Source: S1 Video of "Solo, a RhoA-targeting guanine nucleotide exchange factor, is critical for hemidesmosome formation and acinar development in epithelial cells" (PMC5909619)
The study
The authors examine Solo (ARHGEF40), a guanine nucleotide exchange factor that targets RhoA, in human MCF10A mammary epithelial cells, looking at cell-substrate adhesion, growth in 3D culture and cell traction forces.

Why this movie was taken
Cells were transfected with YFP alone, as the comparison for a companion movie of YFP-tagged Solo. They were cultured for 24 h on a soft silicone substrate thinly coated with Matrigel, with overnight serum and EGF starvation. Forces exerted by cells can appear as wrinkles in the substrate, seen in phase contrast. Top left: YFP fluorescence in grey; top right: phase contrast; bottom left: merge with YFP in green; bottom right: empty apart from the scale bar. Only some cells express YFP. Widefield (epifluorescence) microscope, 40x objective, one frame every 5 min, 0 to 150 min (printed clock), 31 frames. Scale bar 20 µm.

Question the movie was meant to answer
How is YFP distributed within the cells, and does its distribution bear any relation to the substrate wrinkles over time?

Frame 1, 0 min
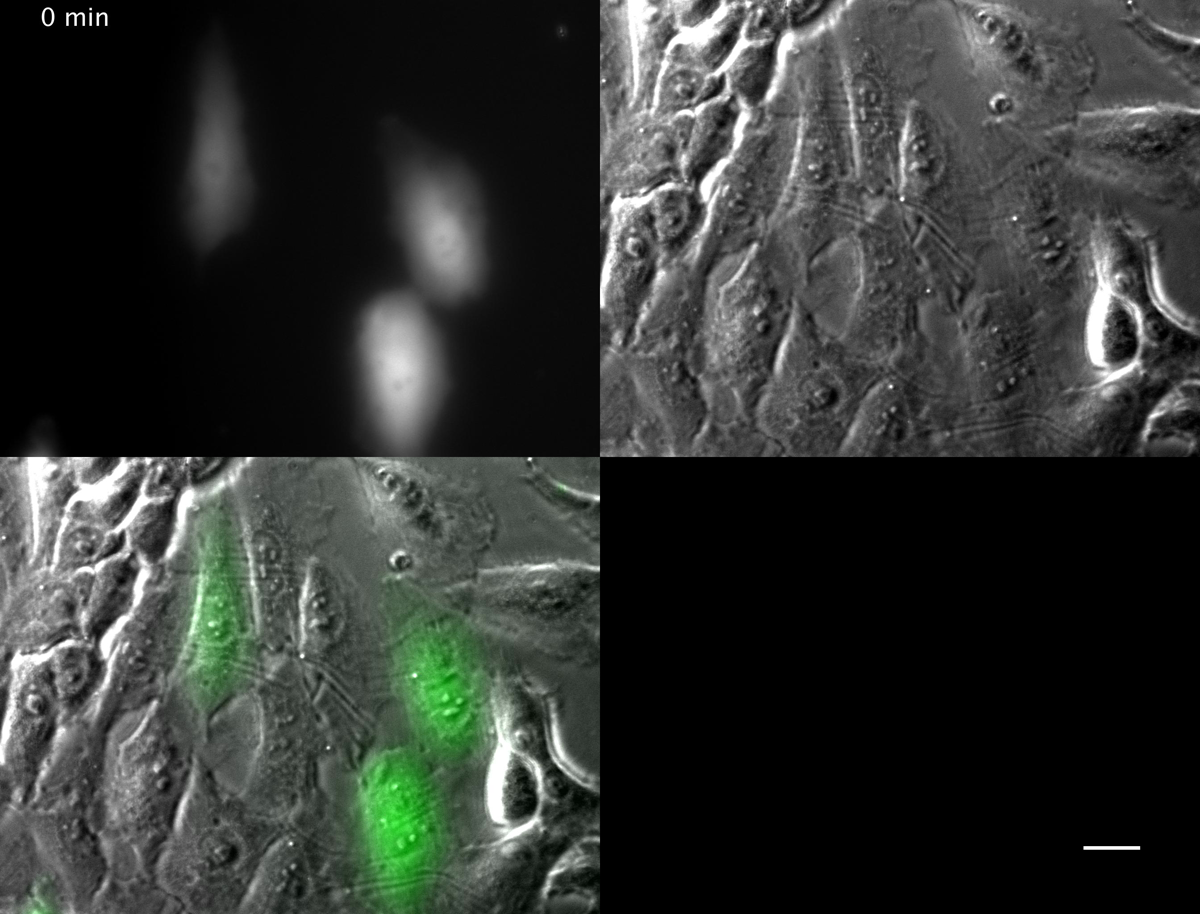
These MCF10A mammary epithelial cells grip the Matrigel-coated silicone through integrin adhesions and pull on it with actomyosin. In epithelial cells generally, RhoA drives this pull through ROCK and myosin II, and cadherin junctions pass part of the tension to neighbours. Where the traction compresses the soft film enough it buckles, usually with folds running across the direction of shortening, so wrinkles are a rough, thresholded readout of force. Solo activates RhoA; YFP alone has no known binding site in this machinery, so this control asks whether a freely diffusing protein appears to follow the wrinkles simply because of cell shape.

The layer is already under tension at the start: fine parallel folds run between and beneath cells, including a crossing bundle near the centre where several cells meet, beside untransfected cells. The cells on one side are packed in a compact, bright-edged group, while most others are well spread. Three YFP-expressing cells are prominent, at unequal levels. YFP fills each cell smoothly, strongest over the thick nuclear region and fading into the thin margins, as expected for a small soluble protein in widefield; small dim spots there are probably nucleoli. YFP shows no fibres, junctional lines or basal patches matching the folds.

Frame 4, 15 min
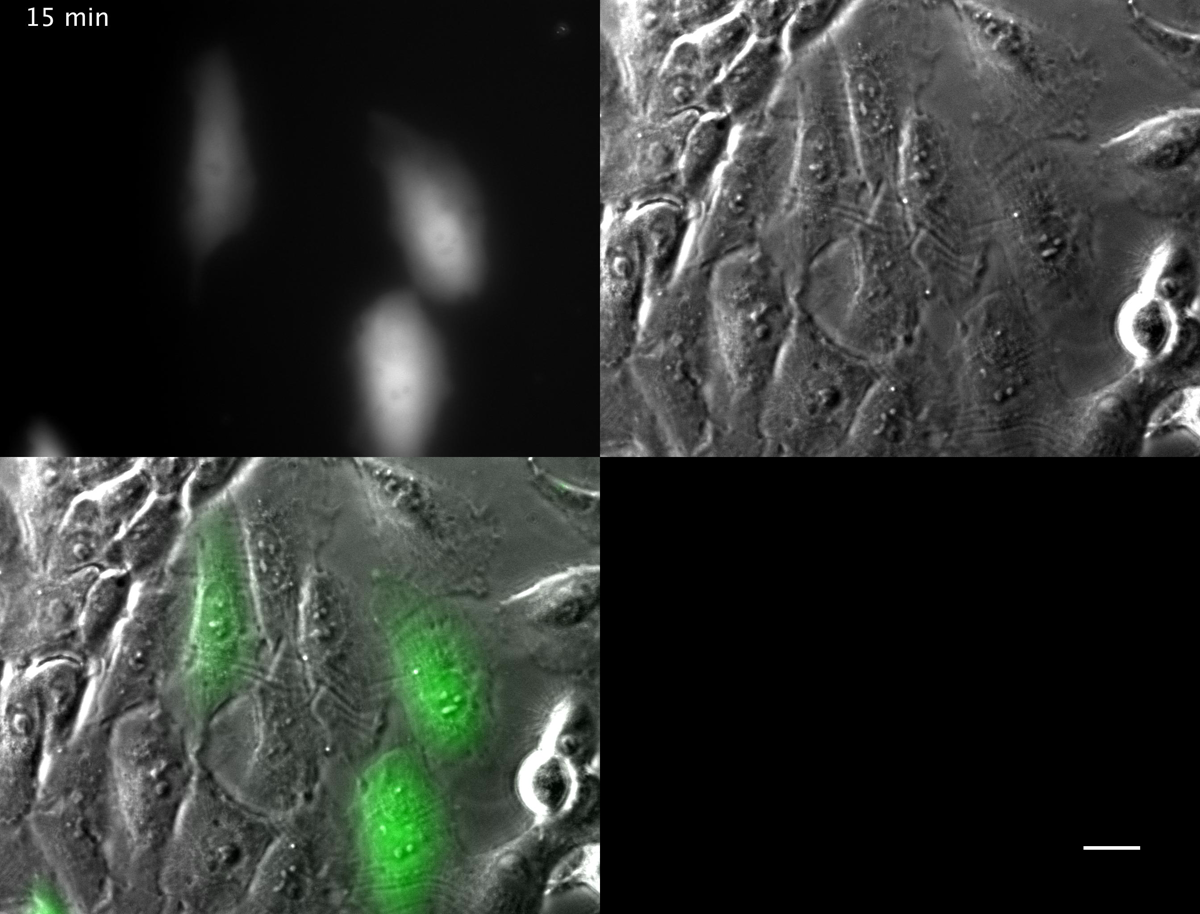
The cells are remodelling their adhesions faster than the layer is relaxing, and one is probably entering division. The spindle-shaped untransfected cell beside the upper right-hand YFP cell draws its pointed end back, mostly by 10 min, probably by releasing adhesions while actomyosin keeps contracting. The thick bright-edged untransfected cell beside the right-hand YFP cells shortens from a pear shape into a sphere within 5-10 min, and its group shifts away from the YFP cells. At 10 min a narrow dark band lies across its middle, which fits a metaphase plate, so mitotic rounding is the likeliest reading, although chromosomes are unlabelled and it has not cleaved by 15 min.

The central fold bundle persists between the spread cells, though its members bend and rearrange, so tension there is held but redistributed. The curved folds running from the lower YFP cell toward the shifting group also remain, as long as before though fainter, so that pull eases only partly.

The upper right YFP cell extends a thin process, and the left one a faint tail. YFP simply fills these extensions and stays smooth, with no enrichment along nearby folds, as expected of a diffusing volume marker.

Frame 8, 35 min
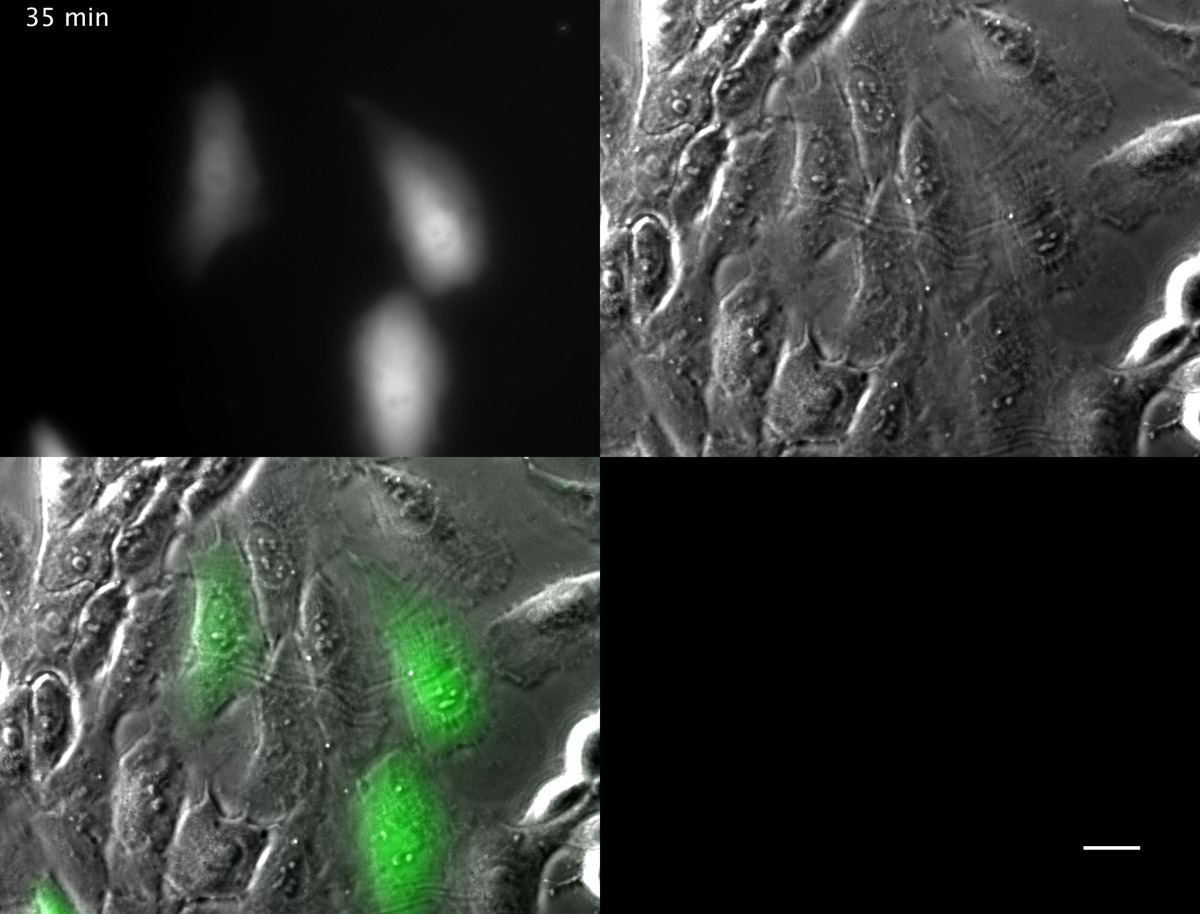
The rounded untransfected cell beside the right-hand YFP cells divides, confirming that its rounding was mitotic. By 20 min it is two bright balls, cleaved along the plane of the dark band seen at 10 min; in animal cells generally, Ect2 and RhoA build the contractile ring there (PMC3763371). By 30-35 min the daughter nearer the lower YFP cell already lengthens and flattens, probably as its cortex softens and adhesions rebuild, and the pair moves farther from the YFP cells.

Elsewhere tension is redistributed. Another untransfected cell, below the central bundle, draws in from 25-30 min, and by 35 min its margin is scalloped into concave arcs held at sharp points, which suggests contraction against the few remaining adhesions or junctions. Its body looks more compact and granular, so early mitotic rounding is possible but unproven. The left YFP cell pulls back its upper end and broadens below.

New fine folds appear between the right-hand YFP cell and the untransfected cell above it, clearest from 25-35 min, and the central bundle straightens in places. Probably local traction has passed the buckling threshold, though which cell supplies it cannot be told.

The right-hand YFP cell's process becomes longer and sharper. YFP fills it evenly but gathers at neither new nor old folds, so wrinkling alone does not concentrate a soluble protein.

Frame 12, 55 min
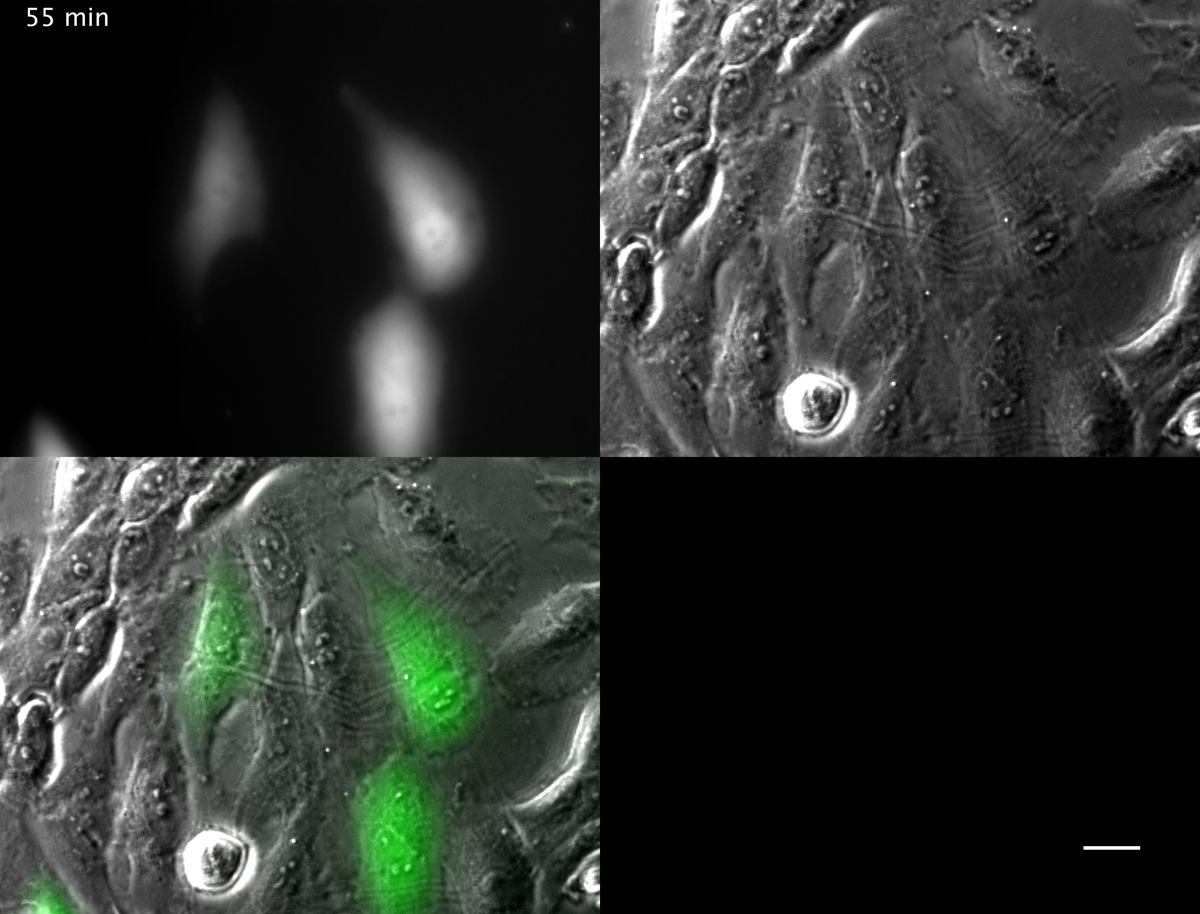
The untransfected cell below the central bundle now rounds up completely, its flat scalloped body becoming a thick, bright-edged ball: the edge draws in by 40 min, thickens sharply by 45 min and is nearly spherical by 55 min. Dark, clumped material inside and the smooth, unblebbed outline favour mitotic rounding over death, though chromosomes are not labelled and this cell has not divided. In dividing cells generally, Ect2 activates RhoA to stiffen the rounded cortex (PMC3763371) while most adhesions disassemble. Meanwhile the first pair's daughter nearer the lower YFP cell flattens into an elongated body along its group's edge.

The neighbours remain spread and tense. The central folds become bolder and more continuous toward the left YFP cell, beneath its lower part. That cell narrows and draws out a tail beside the gap, so it may be pulling harder, or the rounding cell's release may have shifted the load. The folds above the right-hand YFP cell also strengthen, so tension rises in more than one place.

YFP thins with the left cell's narrowing ends and shows no bands where folds cross beneath it, again tracking cell thickness rather than traction.

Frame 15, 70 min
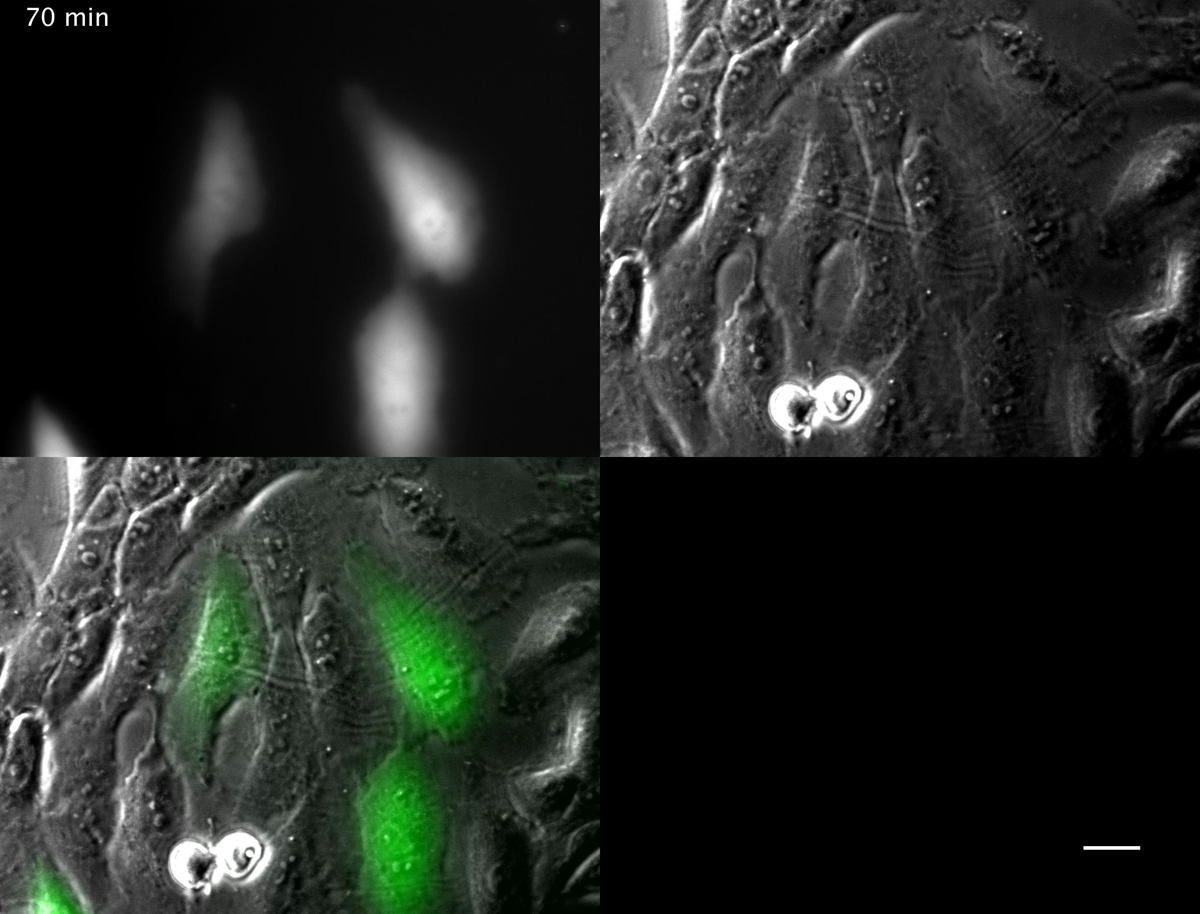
The rounded untransfected cell divides, confirming the mitotic reading and giving the second division of the movie. At 60 min its dark internal material is gathered into a compact band, probably the metaphase plate. By 65 min the cell is cleaved into two lobes across that band's plane, and by 70 min they are two bright balls meeting at a narrow waist, with small surface protrusions near it. Anaphase onset and most furrowing therefore fit within about 5-10 min. In animal cells generally, the spindle midzone positions Ect2, which activates RhoA at the equator and drives an actomyosin ring; abscission normally comes much later and cannot be judged here.

The neighbours stay spread and keep pulling. The central folds persist as several parallel lines but reach less far beneath the left YFP cell, so tension there has probably shifted slightly. Folds near the right-hand YFP cell remain.

The lower YFP cell tapers toward the right-hand one, with a faint YFP-filled strand across the narrow gap between them, and the left cell keeps its faint tail. YFP stays smooth, with no change where the folds shorten and no bands where they persist.

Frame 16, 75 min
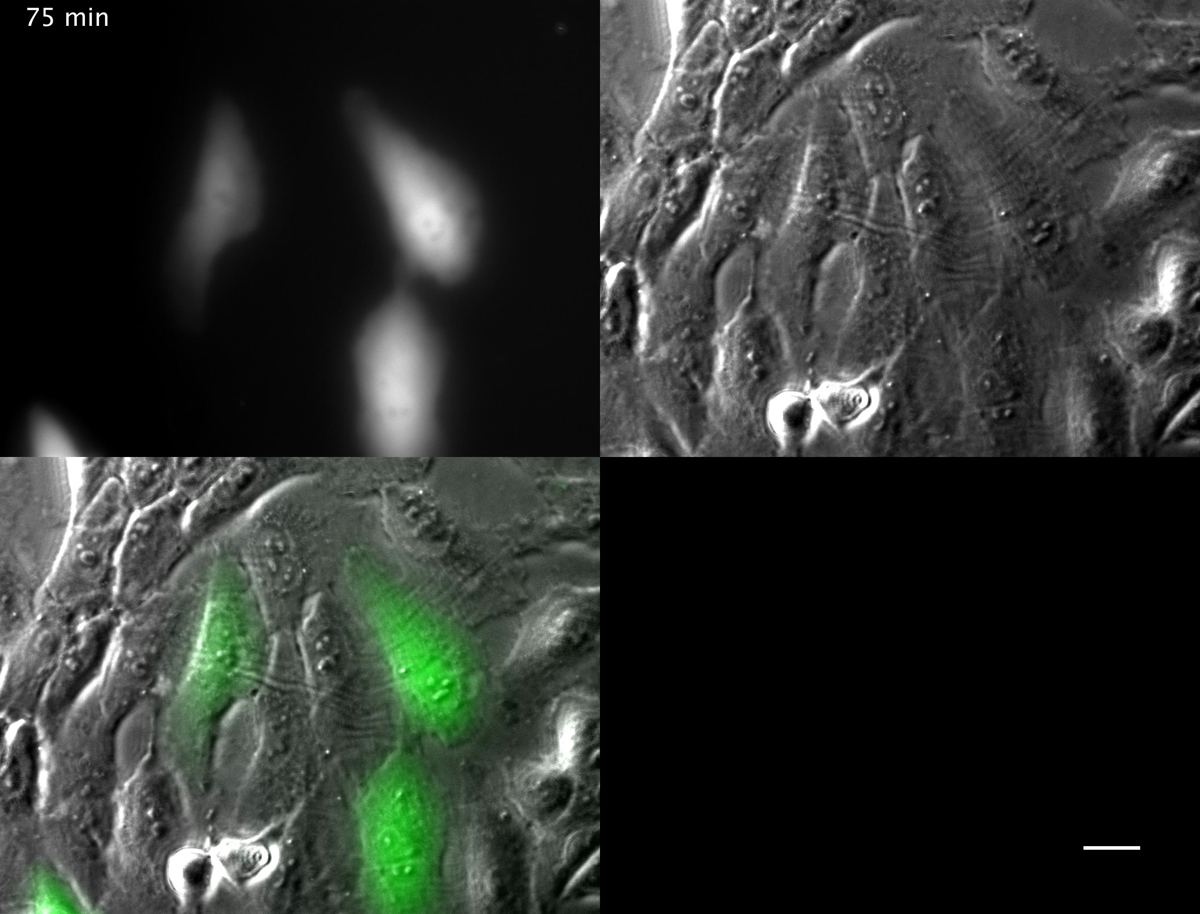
The daughters are already leaving mitotic shape. The one nearer the lower YFP cell flattens from a bright ball into a lower, angular form with a pointed outer edge and visible internal structure, while its sister stays more rounded and they still meet at a narrow waist. In dividing epithelial cells generally, falling Cdk1 activity lets the cortex soften and integrin adhesions rebuild, so this daughter is probably beginning to respread, slightly ahead of its sister.

Tension nearby is again uneven. The long folds between the right-hand YFP cell and the untransfected cell above it begin to fade and shorten, suggesting partial local relaxation, although a brief dip in phase illumination at 70 min exaggerates the step. The central bundle persists, with one wavy fold now standing out. At the margin facing the lower YFP cell, the thick smooth edge left by the first division breaks up: one cell, probably a first-pair daughter, pushes a low, thin apron out in front while its neighbour still bulges, which looks like spreading rather than contraction.

YFP barely changes in any cell: it stays smooth and brightest over the thick nuclear region even as the adjacent folds weaken, so its distribution remains uncoupled from wrinkling.

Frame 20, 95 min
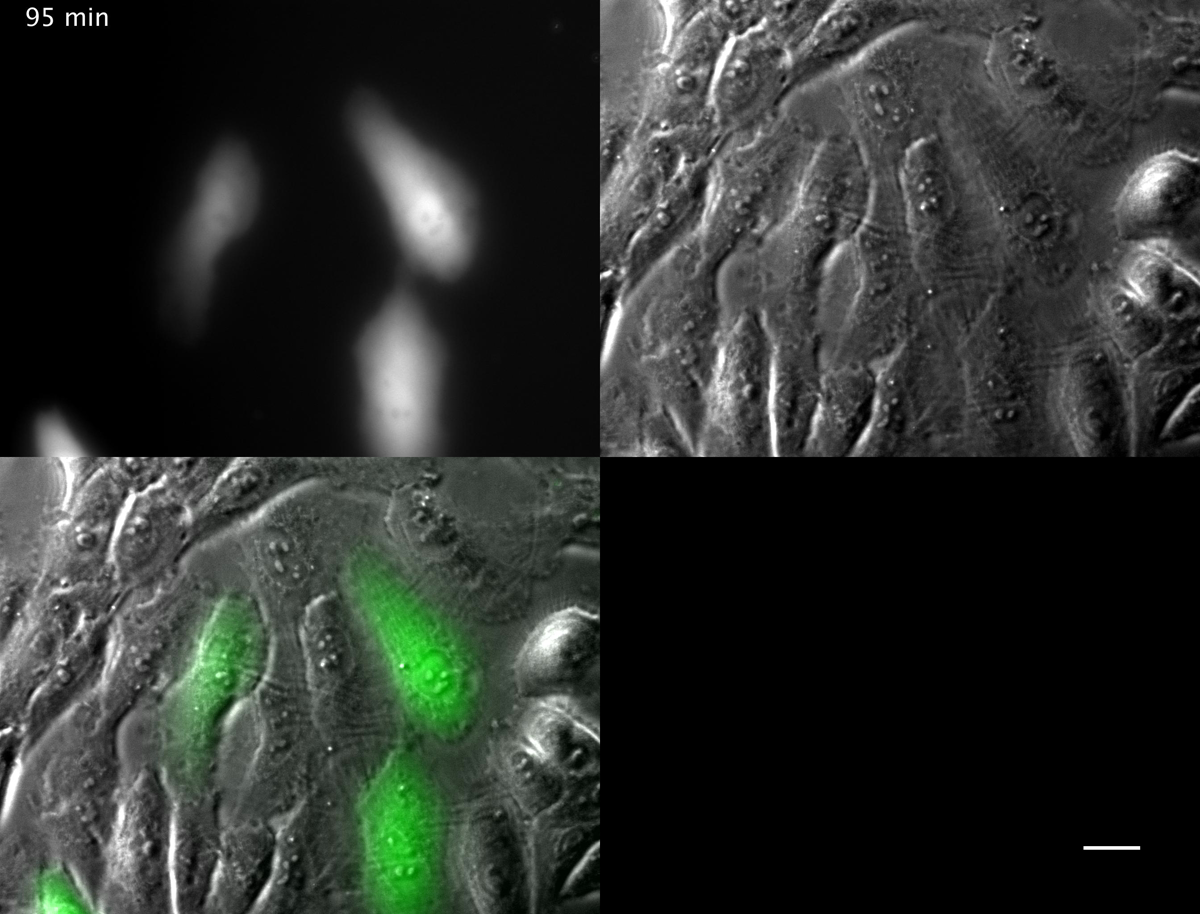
Both untransfected daughters of the second division finish flattening and rejoin the layer. The one nearer the lower YFP cell is already low and angular by 80 min, its rounder sister follows by about 85 min, and by 95 min both are thin and elongated between their neighbours. Probably the mitotic cortex has relaxed and integrin adhesions have rebuilt, within about 30 min of cleavage. Two cells at the far margin, probably the first pair, also spread toward the YFP cells, flat enough by 85 min to show their nuclei.

Tension continues to move around. The bold central fold shrinks to fainter, shorter lines as the left YFP cell withdraws its pointed upper end and becomes blunter, so that retraction may have unloaded the film. From 80-85 min fine folds appear between the lower YFP cell and the untransfected cell beside it. The untransfected cell that was spindle-shaped at the start pulls in its tapered end, mostly at 90-95 min, and thickens into a dome; contraction or early mitotic rounding could explain this. Above it, another cell spreads a thin lamella toward the gap.

YFP follows the left cell's new outline but remains smooth, with no enrichment toward the new folds and no change in pattern as the old ones fade.

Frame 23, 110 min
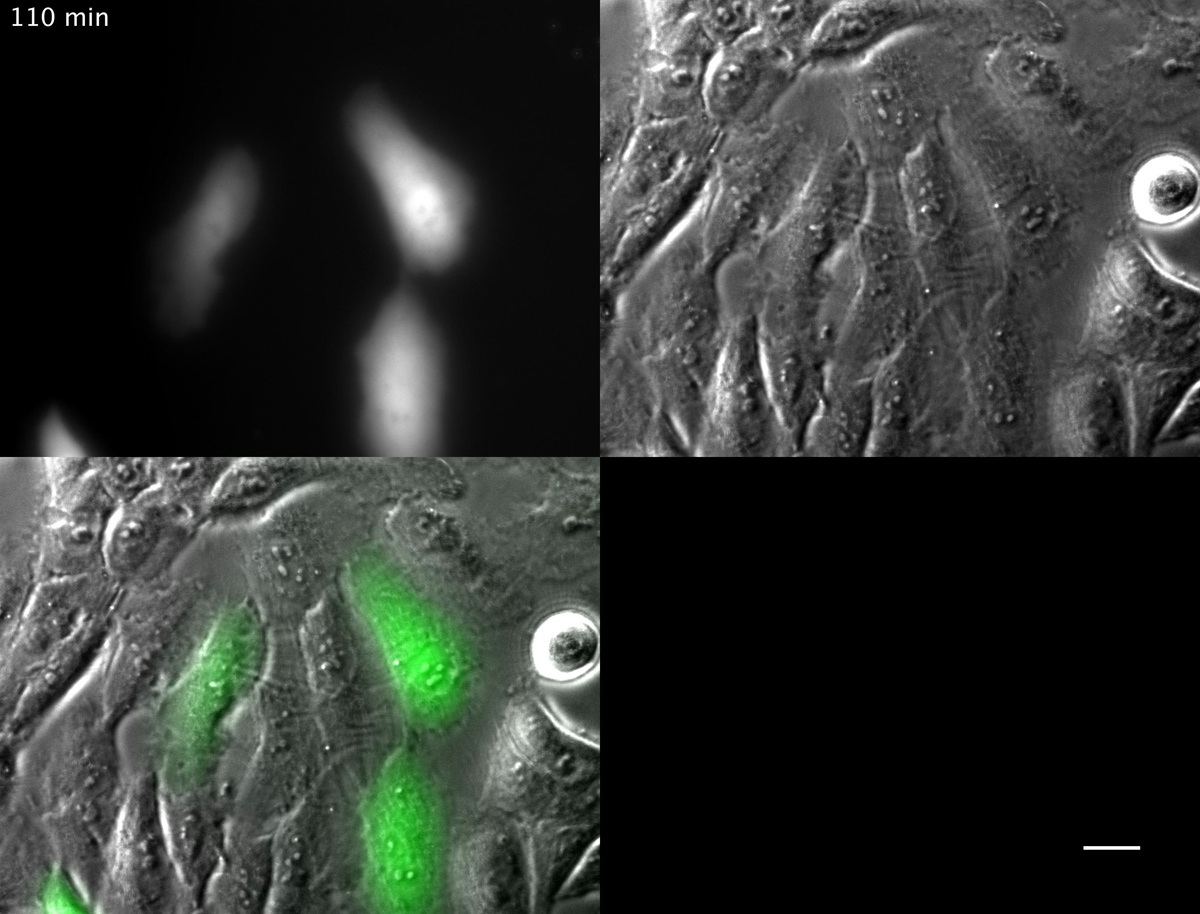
The domed untransfected cell loses most of its spread contact with the film. It is still a broad dome at 100 min, then becomes a compact, intensely bright-edged sphere by 105 min, and stays round at 110 min. The abruptness suggests cortical contraction combined with adhesion release. Mitotic rounding remains plausible, since two other cells in this layer rounded and then divided, but its dense, granular centre shows no clear metaphase plate, so detachment or early death cannot be excluded. The untransfected neighbours below it change at the same step, leaving a smooth curved edge facing the sphere, perhaps because a shared contact has loosened.

The fine folds between the lower YFP cell and its untransfected neighbour weaken at 100 min, before the sphere forms, and are gone by 105-110 min, consistent with local unloading. Some fine central folds remain, so tension is not lost everywhere. A dark transverse line becomes distinct beside the nucleus of the right-hand YFP cell, probably a new fold under that cell.

The left YFP cell's lower end broadens and becomes more irregular. YFP follows this reshaping yet remains smooth, without changing where folds fade or gathering where they persist.

